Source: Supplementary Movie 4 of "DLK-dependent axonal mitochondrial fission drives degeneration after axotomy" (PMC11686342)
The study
The authors cut single axons of human iPSC-derived glutamatergic neurons (i3Neurons) with a laser, film the response of the axon, its mitochondria and the cell body, and test what the kinase DLK, the mitochondrial protein DRP1 and calcium do in it.

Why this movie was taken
It is the vehicle control (DMSO, about 1 h pretreatment) for a matching movie of neurons treated with the calcium chelator BAPTA-AM. Neurons 10-14 days old express mitochondria-targeted GFP (green). Cells are plated in the centre of the dish so that single axons grow outwards. One panel shows a stretch of one axon; the study mainly follows the part still connected to the cell body. According to the methods, images are 5 s apart, with five taken before the cut and about 5 min after it. The printed clock runs from 00:00 to 05:20, apparently minutes:seconds although labelled 'sec'. The cut site and cell body direction are not labelled. Scale bar 25 µm.

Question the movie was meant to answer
Do the mitochondria in a vehicle-treated axon change in shape, number or position after a laser cut, and if so, when and where?

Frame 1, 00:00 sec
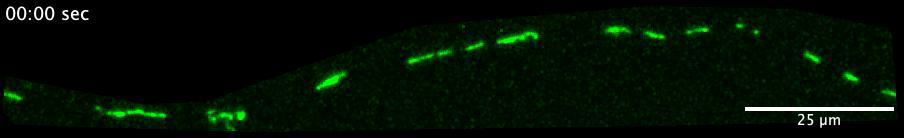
A single axon of a human glutamatergic neuron is being filmed through its mitochondria: the GFP sits inside the organelles, so the axon's membrane and cytoskeleton are invisible and its course is traced only by the mitochondria strung along it. In axons generally, mitochondria supply ATP and buffer calcium. Motors carry some along microtubules while many stay docked, and fusion balanced against DRP1-driven fission sets their length.

By the stated schedule, this frame precedes the cut, and the organelles look like a resting population. Most are separate rods about 2 to 4 µm long, such as the enlarged one, with a smooth, unbeaded outline. A few stretches reach roughly 7 to 11 µm, though these could be several mitochondria end to end. Gaps of many micrometres separate some of them, as is usual in thin axons. One irregular, bent cluster may mark a swelling, a branch or overlapping organelles, and two small dots show that short mitochondria exist before injury. Transport cannot be judged from one frame.

A laser cut should open the axon to extracellular calcium, which could trigger fission, swelling or arrest of transport. DMSO leaves calcium unchelated, so this axon provides the reference for BAPTA-AM. Rounding or breakup must be measured against these rods.

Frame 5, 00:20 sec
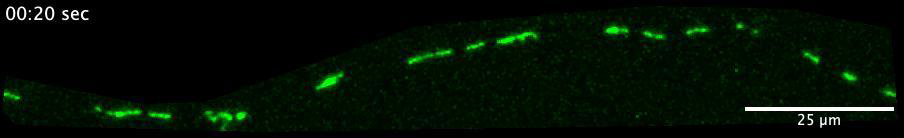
The mitochondria are still behaving as a resting population, mostly docked but with small contacts being made and lost. By the stated schedule this is the fifth and last image before the cut, so these changes are baseline.

The longest stretch has come apart: its last 3 to 4 µm first shifted back slightly, then slid away, opening a gap of about 1 µm by 00:15 to 00:20. At roughly 0.1 µm/s this is slower than typical motor-driven runs, suggesting a brief or tethered pull. The pieces may have been separate mitochondria lying end to end, as suspected earlier, or one that divided; a matrix marker cannot tell these apart without a photoactivation test. Conversely, two neighbouring rods with a narrow gap at 00:00 now touch, which could be contact or fusion.

The other organelles keep their places and rod shapes, with no rounding or beading, so one isolated separation after the cut would not by itself show injury-induced fission.

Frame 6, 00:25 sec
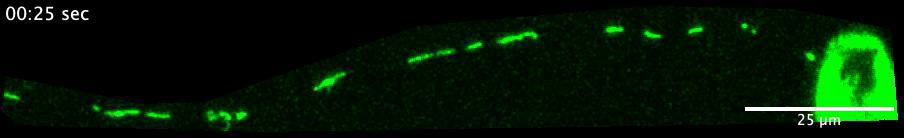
The axon is being cut now, at the end of the filmed stretch where a saturated glare about 13 µm wide has appeared within one 5 s interval. Nothing in a thin axon could fill that area with GFP, so the light probably comes from the laser pulse or the material it damaged, not from mitochondria, and it hides the two organelles there. Nearly all the visible axon therefore lies on one side of the injury, probably the side still joined to the cell body, given the study's focus.

If the membrane has been breached, calcium should be entering there, but this marker cannot show it. The mitochondria nearest the injury have already responded. The one beside the glare shortens from about 3.3 to 2.3 µm, and the next three rods, roughly 20 to 35 µm away, shorten from about 3.5 to between 2.6 and 3.0 µm, mainly because the tips facing the cut draw in or dim. The rod about 55 µm away shortens slightly, while the longer stretches and the bent cluster farther back show no clear shortening. A response graded with distance is hard to explain by a focus shift. No organelle near the cut has visibly divided, so contraction comes first here and any fragmentation has yet to develop.

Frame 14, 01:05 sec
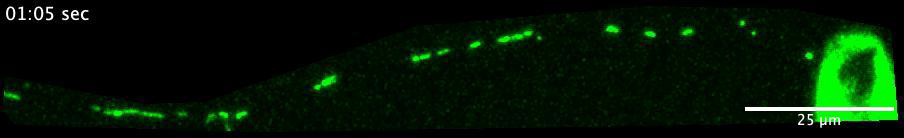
The mitochondria keep shortening and rounding up, mostly within about 85 µm of the cut. The organelle beside the injury becomes a dot, and the next three rods, about 3.5 µm long before the cut, were near 2.5 µm by about 00:40 and are now about 2 µm; one also creeps about 1 µm away from the cut while its neighbours stay put. The two rods near 65 µm that had touched at 00:20 are clearly apart from about 00:50 as both shorten. The long stretch about 50 µm away turns knobbly and sheds a small dot at about 00:55 to 01:00, a plausible fission, and the enlarged rod shortens and narrows at its waist. Since few new pieces appear, contraction or swelling currently explains more than division does. Calcium entering at the cut is a likely trigger, but unmeasured here, and dimming tips could exaggerate the shortening.

About 115 µm away, two rods stay elongated and touch again. A small mitochondrion leaves the bent cluster at about 00:50, moving away from the injury at roughly 0.2 µm/s, so transport persists there. The glare has now outlasted the cut by 40 s, so it marks lasting damage rather than the pulse itself.

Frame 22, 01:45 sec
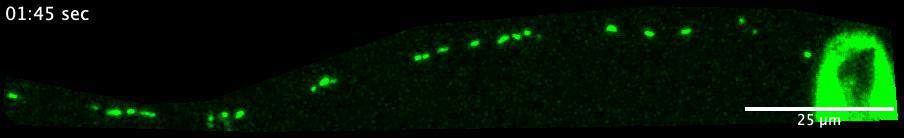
The mitochondria are now parting into shorter pieces in place, and the response has reached the far end of the filmed axon. About 115 µm from the cut, one of the two touching rods narrows and parts between about 01:10 and 01:30. By 01:45 that chain is three bodies separated by narrow gaps, the outer two still about 3 µm long, making division more likely here than contraction alone, though end-to-end organelles could also separate. The stretch about 50 µm away likewise resolves into three pieces, and the bent cluster separates into distinct spots. The enlarged organelle about 85 µm away is pinching at its waist: the signal there has dropped to little more than a third of that on either side, leaving a small knob on the end away from the cut. The two rods near 65 µm go on shortening. The farthest organelle, roughly 135 µm away, starts to condense from a rod at about 01:35.

Organelles near the injury change little further, so the response appeared there first and farther away later. A signal spreading from the cut and activating DRP1 would fit, but neither is measured here, and longer organelles may simply take longer to divide.

The travelling mitochondrion reaches the distant pair at about 0.2 µm/s by 01:15, then cannot be distinguished; it may have docked, fused or overlapped. No other clear run is visible.

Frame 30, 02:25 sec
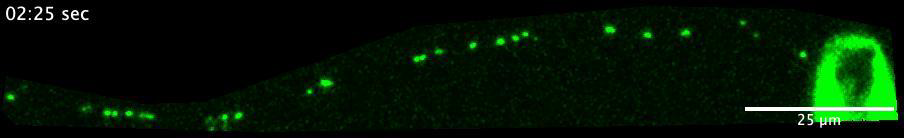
The mitochondria have largely settled into a shortened state, but one clear separation completes in this interval. About 85 µm from the cut, the knob at the far end of the enlarged organelle comes away by about 01:50 as a dot about 1 µm across and stays separate through 02:25, while the main body goes on condensing to about 3 µm. An organelle that narrowed at its waist and then parted there is one of the better candidates for fission in this axon, although a thin bridge below detection cannot be excluded. In the chain about 115 µm away, the largest piece, nearly 3 µm long, shows two lobes about 1 µm apart from about 02:05, but the signal between them stays at roughly three quarters of theirs. It is therefore constricted or made of touching bodies, not visibly divided. The shorter two pieces of the stretch near 50 µm become better resolved.

Position changes little. The organelle beside the injury creeps about 0.7 µm away from it, at roughly 0.02 µm/s, probably carried by slight local retraction rather than a motor, while its neighbours hardly move. Beyond the distant chain, a dim small mitochondrion shifts about 1.5 µm farther from the cut, mostly after 02:10, so some movement persists. No organelle re-elongates, which gives no sign of recovery yet.

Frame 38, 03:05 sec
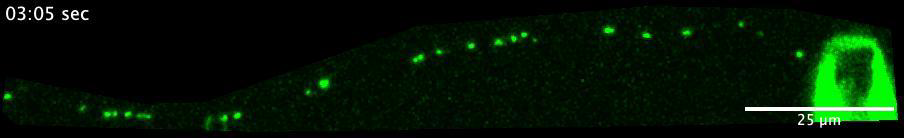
The shortened, divided state is holding: about 2.7 min after the cut the mitochondria remain short and separate, and nothing re-elongates. The body about 85 µm from the injury continues to round, from about 3 to 2.4 µm, and the dot it released stays apart, which strengthens division as the explanation there. About 115 µm away, the largest piece keeps two lobes joined by strong signal, so its division is not complete at this resolution. Fission has probably mostly run its course, with fusion not yet restoring length, though neither rate is measured here.

The organelle beside the injury keeps creeping back at about 0.015 µm/s, while most others shift by 0.3 µm or less, as slight local retraction would predict. A faint neighbour instead drifts about 1 µm toward the cut by 02:45, then stalls, so it is not simply carried along with that retraction. Beyond the distant chain, the dim mitochondrion moves another 0.6 µm away from the cut by about 02:35 and then stops, and the farthest organelle shifts the same way by about 0.4 µm. No sustained motor-like run is visible, but with so few mobile mitochondria at baseline this does not prove transport has stopped.

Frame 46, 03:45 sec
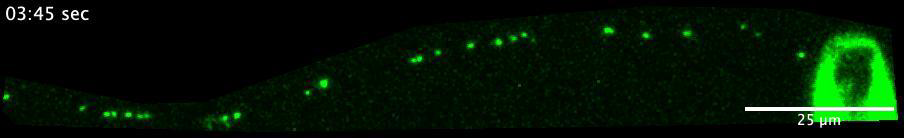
The mitochondria have nearly reached a plateau: about 3.3 min after the cut they remain short and rounded along the whole filmed stretch, with no re-elongation or motor-like run. The separate pieces in the chain about 115 µm away keep their number and spacing. Near 65 µm, the larger of the two shortened rods now shows two lobes about 1 µm apart in most images, merging into one body at 03:10 and 03:30. The signal between the lobes stays high, so this is a constriction or two touching bodies rather than a finished division; its smaller partner stays clearly separate throughout. Any fission and fusion still under way produce little net change at this resolution.

The organelle beside the injury has stopped creeping back and edges about 0.3 µm toward the cut, while the rods-turned-dots farther along stay put. This is close to the limit of measurement, but it shows that the local pull I attributed to retraction has paused or slackened; the axon is not steadily withdrawing. Persistent rounding would fit lasting calcium or metabolic stress, or simply slow fusion, none of which GFP in the matrix can distinguish.

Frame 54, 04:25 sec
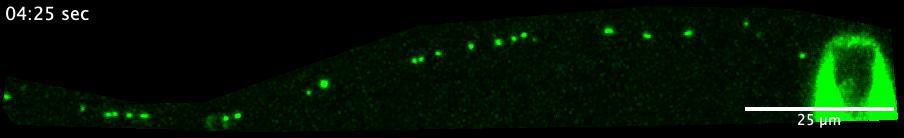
The mitochondria hold their shortened state: about 4 min after the cut they remain short and separate, with no re-elongation, clear new division or motor-like run. In the distant chain, the piece nearest the injury still shows two lobes at 03:50, then from about 03:55 is a single body that shortens from roughly 2.2 to 1.5 µm. Two lobes can thus be a passing stage of contraction rather than the start of fission. Near 65 µm, the larger body stays two-lobed with strong signal between the lobes, neither fully dividing nor regaining length.

Most organelles shift about 0.1 to 0.2 µm toward the cut together, even at the far end. That suggests shared drift and weakens my earlier reading of the slight reversal beside the injury as relaxing local pull. One small, dim mitochondrion near the cut moves farther, about 0.4 µm net, in uneven steps of up to almost 1 µm, as expected for tethered jiggling. Fusion or transport has probably not recovered enough within minutes to rebuild the resting rods, though neither was measured here.

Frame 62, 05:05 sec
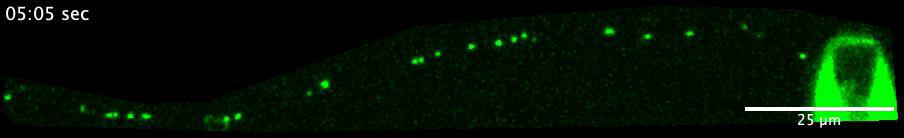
The mitochondria remain short and rounded about 4.7 min after the cut, with no sustained run, lasting division or re-elongation. Near 65 µm the larger body is still two-lobed, with signal bridging the lobes, and the distant chain keeps its number and spacing. A small, dim organelle nearer the cut jumps about 0.8 µm away from it within 5 s, then slips most of the way back over about 20 s, as a tethered mitochondrion would. Most others move only 0.1 to 0.2 µm.

The organelles still hold their GFP as compact spots, which argues against widespread rupture of the inner membrane. It does not show that they remain polarised or make ATP.

Taken together, this vehicle-treated axon shows shortening near the injury within seconds, later shortening and probable fission farther away, and little relocation. This pattern would fit calcium-triggered, DRP1-dependent fission, but calcium's role depends on the BAPTA-AM comparison and DRP1's on a direct test. One axon cannot separate injury signalling from wider laser stress.

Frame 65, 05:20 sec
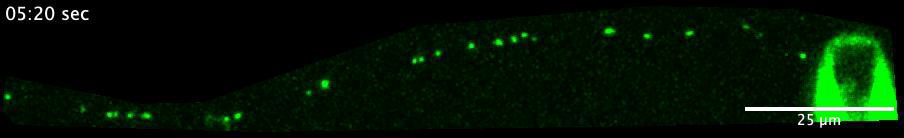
The mitochondria end the recording short and rounded, almost 5 min after the cut, and nothing changes measurably over these last 15 s. Near 65 µm the larger body keeps its two lobes with signal between them. The farthest piece of the distant chain nearly blurs into one short body for a single image and then shows two lobes again, so contact or a remaining bridge is at least as likely as complete division. The dim organelle near the cut, which had jumped and slipped back, now barely moves, in line with tethering rather than transport.

The lack of regrowth means that fusion has not visibly rebuilt the rods within this window. It cannot show whether the damage is permanent, because refusion or renewed supply from the cell body could take longer than 5 min. For the comparison with BAPTA-AM, the vehicle response in this axon is therefore a lasting change in shape, with a modest rise in the number of distinct pieces and little relocation.

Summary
Axonal mitochondria are mostly docked organelles whose length reflects fusion balanced against fission, and their matrix GFP reports shape and position. Before the cut (00:00–00:20) they were mainly rods 2–4 µm long, with a few longer stretches, one of which came apart spontaneously. The axon was cut at about 00:25, at one end of the filmed stretch. Within that first image the organelles up to about 35 µm away had already shortened, and by 01:05 the nearest rods had gone from about 3.5 to 2 µm, while those about 115 µm away were still elongated. Between about 01:10 and 01:55 the distant chain narrowed and parted, the stretch near 50 µm resolved into pieces, and the enlarged organelle near 85 µm pinched off a dot that stayed separate. By 02:25 most were short, and they stayed so to 05:20 with slow further rounding and no visible regrowth. Most kept their places: they changed shape where they were docked rather than being rearranged. Calcium entering at the cut and activating DRP1-dependent fission would fit, but neither was measured; in injured rat corticospinal axons, mitochondrial fragmentation does depend on DRP1 (PMC8209475). Compact, GFP-retaining bodies argue against widespread inner-membrane rupture, but do not show that the organelles still work.

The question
Shape changes clearly: rods shorten near the cut within 5 s, along the filmed axon by about 02:25, and are still short at 05:20. Number changes partly: the distant chain, the stretch about 50 µm away and the enlarged organelle near 85 µm yield more pieces, but contraction, end-to-end organelles and two-lobed bodies that never clearly divide make the true fission count uncertain. Position changes little: one mitochondrion travels about 5 µm, the organelle beside the cut creeps back about 2 µm by 03:05, a dim distant one moves about 2 µm, and most others shift by about 1 µm or less. The movie therefore answers the question clearly for shape and timing, partly for number, and fairly well for position. It is one axon without an uncut control, and the cell-body side is unlabelled. It cannot show that calcium is required. In the matching BAPTA-AM recording the organelles beside the cut also shorten within seconds while those beyond about 60 µm change little over the first 2 min, which suggests that calcium matters most for the distant response, but that is again one axon.

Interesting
1. The response starts within 5 s near the cut but about 115 µm away only after 45–55 s. A slowly spreading calcium wave is a tempting explanation, yet in the companion calcium recording of a vehicle-treated axon the signal rises along more than 140 µm within one 5 s interval. The delay may instead lie downstream of calcium, in its local size or in slower division of longer organelles; the body near 85 µm parts later than the chain at 115 µm, so a single front speed is not supported. I am fairly sure of the delay, unsure of its cause. Imaging calcium and mitochondria in the same axon would test it.

2. Many rods shrink into single dots without visible fragments, starting within seconds at the tips facing the cut. This could mean swelling or contraction separate from fission. I am moderately sure, since tip dimming could mimic it. Loss of DRP1, matrix and outer-membrane markers, and electron microscopy would separate these.

3. One mitochondrion runs away from the injury at about 0.2 µm/s and can no longer be followed at about 01:15, around when the distant chain breaks up. The signal might arrest motors, perhaps through calcium-binding Miro (reviewed in PMC4211407), or the organelle may have docked, fused or overlapped. Confidence is low: one organelle. Kymographs of many axons, with calcium-insensitive Miro, would test it.

